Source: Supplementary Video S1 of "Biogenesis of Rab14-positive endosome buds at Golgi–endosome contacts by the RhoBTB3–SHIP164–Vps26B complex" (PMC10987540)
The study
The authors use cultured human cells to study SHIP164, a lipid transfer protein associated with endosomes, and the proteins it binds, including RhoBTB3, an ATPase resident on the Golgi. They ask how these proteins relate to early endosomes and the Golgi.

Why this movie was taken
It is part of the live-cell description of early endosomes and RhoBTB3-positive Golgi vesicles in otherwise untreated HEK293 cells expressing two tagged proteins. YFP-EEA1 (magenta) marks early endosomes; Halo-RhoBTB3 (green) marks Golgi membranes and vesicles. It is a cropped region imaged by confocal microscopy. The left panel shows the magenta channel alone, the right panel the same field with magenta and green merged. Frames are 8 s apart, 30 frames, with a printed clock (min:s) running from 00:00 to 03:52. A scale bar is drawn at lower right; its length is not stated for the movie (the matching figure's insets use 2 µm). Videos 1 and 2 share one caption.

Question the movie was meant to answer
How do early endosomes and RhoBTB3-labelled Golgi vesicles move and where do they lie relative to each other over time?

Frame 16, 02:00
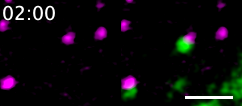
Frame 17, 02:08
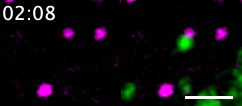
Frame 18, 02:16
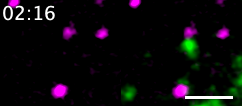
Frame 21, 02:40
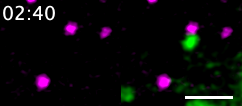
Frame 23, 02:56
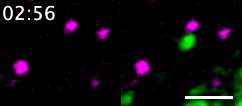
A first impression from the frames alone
The pair's separation lengthens slowly, returns quickly, then starts lengthening again, like a loaded elastic link. In the frames, estimated by eye, the centre-to-centre distance grows from about 0.15 of a scale bar (frame 14) to 0.2 (frames 15-17), 0.3 (frames 18-22), 0.35 (frame 23) and 0.45 (frame 24). It drops back to about 0.25-0.3 within 8 s (frame 25) and to under 0.2 by frame 28, then lengthens again in frames 29-30. The endosome makes most of the outward movement, while the RhoBTB3 membrane stays nearly in place. The separation before rejoining (frames 12-14) also peaked near half a scale bar and reversed in one interval. Step correlation, which the notes used, would miss such a pattern. Inference: a motor pulls the endosome against an extensible tether with a limited length, or draws out a membrane neck, until the motor detaches and the link recoils. The RhoBTB3 projection across the gap in frame 24 fits this. A motor reversing on a shared track is the main alternative. There is only about one full cycle plus an earlier excursion, so periodicity cannot be claimed.

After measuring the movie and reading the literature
Endosome drifts off Golgi vesicle, then returns once
In one of the two endosome and Golgi-vesicle pairs filmed, the endosome moved gradually outward, left a brief gap and came back within 8 seconds; this happened once, and the movie cannot show whether an elastic link or ordinary back-and-forth movement brought it back.

The distance trace the first reader drew by eye is largely correct, but it is one event in one of two filmed pairs. The endosome and its RhoBTB3 vesicle lie 0.16 of a scale bar apart at frame 14, hover near 0.28 in frames 18-22, reach 0.47 in frame 24 and return to 0.26 one interval later. The endosome supplies the outward movement and the return, and a neighbour barely moves, so drift is excluded. The vesicle is not still: until frame 22 it moves after the endosome.

The elastic interpretation is untested. Deciding it needs sub-second 3D imaging, a microtubule label and perturbations, none available here. If the bar is 2 µm, the return averages at least 0.066 µm/s, so a motor suffices; the recoil of tethered axonal endosomes reaches 100 µm/s and would be invisible at 8 s.

Several measurements weaken it. The pair's bearing turns 86 degrees and, until frame 22, distance does not meaningfully exceed the sum of apparent radii, as if the endosome slid round its partner or changed depth. Only frame 24 shows a clear gap; about 8 pixels on the axis are empty, and green projections point at the endosome no more often than chance. The asymmetry rests on one step. The earlier excursion opened in one interval and was closed by the vesicle, not the endosome. Video 2 has no such ramp, and its pair finally separates to 1.45 bars.

Other measurements go against my ordinary reading. A ramp-and-reversal detector finds the outward event but none in five unpaired traces, although two of these contain the inward mirror image, both involving one other endosome. Only one of three unpaired traces first compared has similar skew, so the reader's refutation criterion is not met. The vesicle's following and the axial return suit coupling. One null makes the pattern rare (0.7%), while others give 4-8% and 20%; all were chosen after seeing it.

The paper reports repeated kiss-and-run contact and contact durations, and proposes SHIP164 as a tether. It plots no separation trace, and the gap is in none of its stills. Separation and re-association of endosomes and Golgi is known. I judge this one excursion most likely ordinary kiss-and-run movement (about 70%); an elastic link is about 10%. What is left as new is only a single measured trace.

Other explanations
1. Elastic link or membrane neck with recoil, about 10%. For: ordered ramp, axial return to about the earlier distance (12.4 against 13 px), vesicle following, no outward ramp in unpaired traces. Against: one event, no visible bridge, earlier return made by the vesicle, Video 2 separates to 1.45 bars. The test it needs, return faster than motors, cannot be run: the return averages at least 0.066 µm/s, with 8 s sampling.
2. Change of depth at constant contact as the main cause, about 12%. Endosome brightness rises with frame (rank 0.93), equally compatible with growth or EEA1 recruitment; it cannot alone give the frame-24 gap. No z data.
3. Artefact (segmentation, saturation, identity swap), about 3%. Small threshold spread; no other spot near enough at frames 24-25. Saturation limits brightness claims.
4. Something else, about 5%.
Motor reversal on a shared track is counted within the best explanation; no microtubules are imaged.

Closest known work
Nearest for behaviour: PMC10987540 (source, opened): same pair, kiss-and-run; no separation kinetics. PMC7202783 (opened): summarises recycling endosomes separating from and rejoining Golgi stacks; different endosome class.
Nearest for mechanism: PMC4674899 (opened): axonal endosomes on a light-induced elastic tether stall gradually, then recoil repeatedly at up to 100 µm/s; time-resolved, no Golgi partner.
Others: PMC5853478 (opened): plant Golgi pulled by tweezers, ER follows across a 0.6-1.6 µm gap, detaches and reattaches; external force. PMC9067936 (opened): SHIP164 accumulations stay tethered to endosomes, no stretch-recoil. PMC4809892 (opened): review; organelles collide, move in unison, separate. PMC10662051 (abstract only): vesicles with opposing motors reverse without regulators.
Left as new: only the measured distance trace of one excursion; no new kind of behaviour is established.

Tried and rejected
Drift: neighbour moved 1.9 px while the endosome moved 12.6. Repeated frames: none. Frame-24 bridge: rejected. Slow-out/fast-back as a general rule: not supported, one step carries it. Fixed maximum length: frame 13 (0.53 bar), frame 24 (0.47) and Video 2 (0.46, 0.51) look alike, but Video 2 continues to 1.45 bar. My first claim that unpaired traces look alike: withdrawn; they do so in 1 of 3 by skew and 0 of 5 by outward ramp. Several unpaired traces share objects, and detector thresholds were set after seeing the event. A simulated sawtooth was always detected by the sign-flip test, but it was idealised. One script stopped on an error and was rerun.

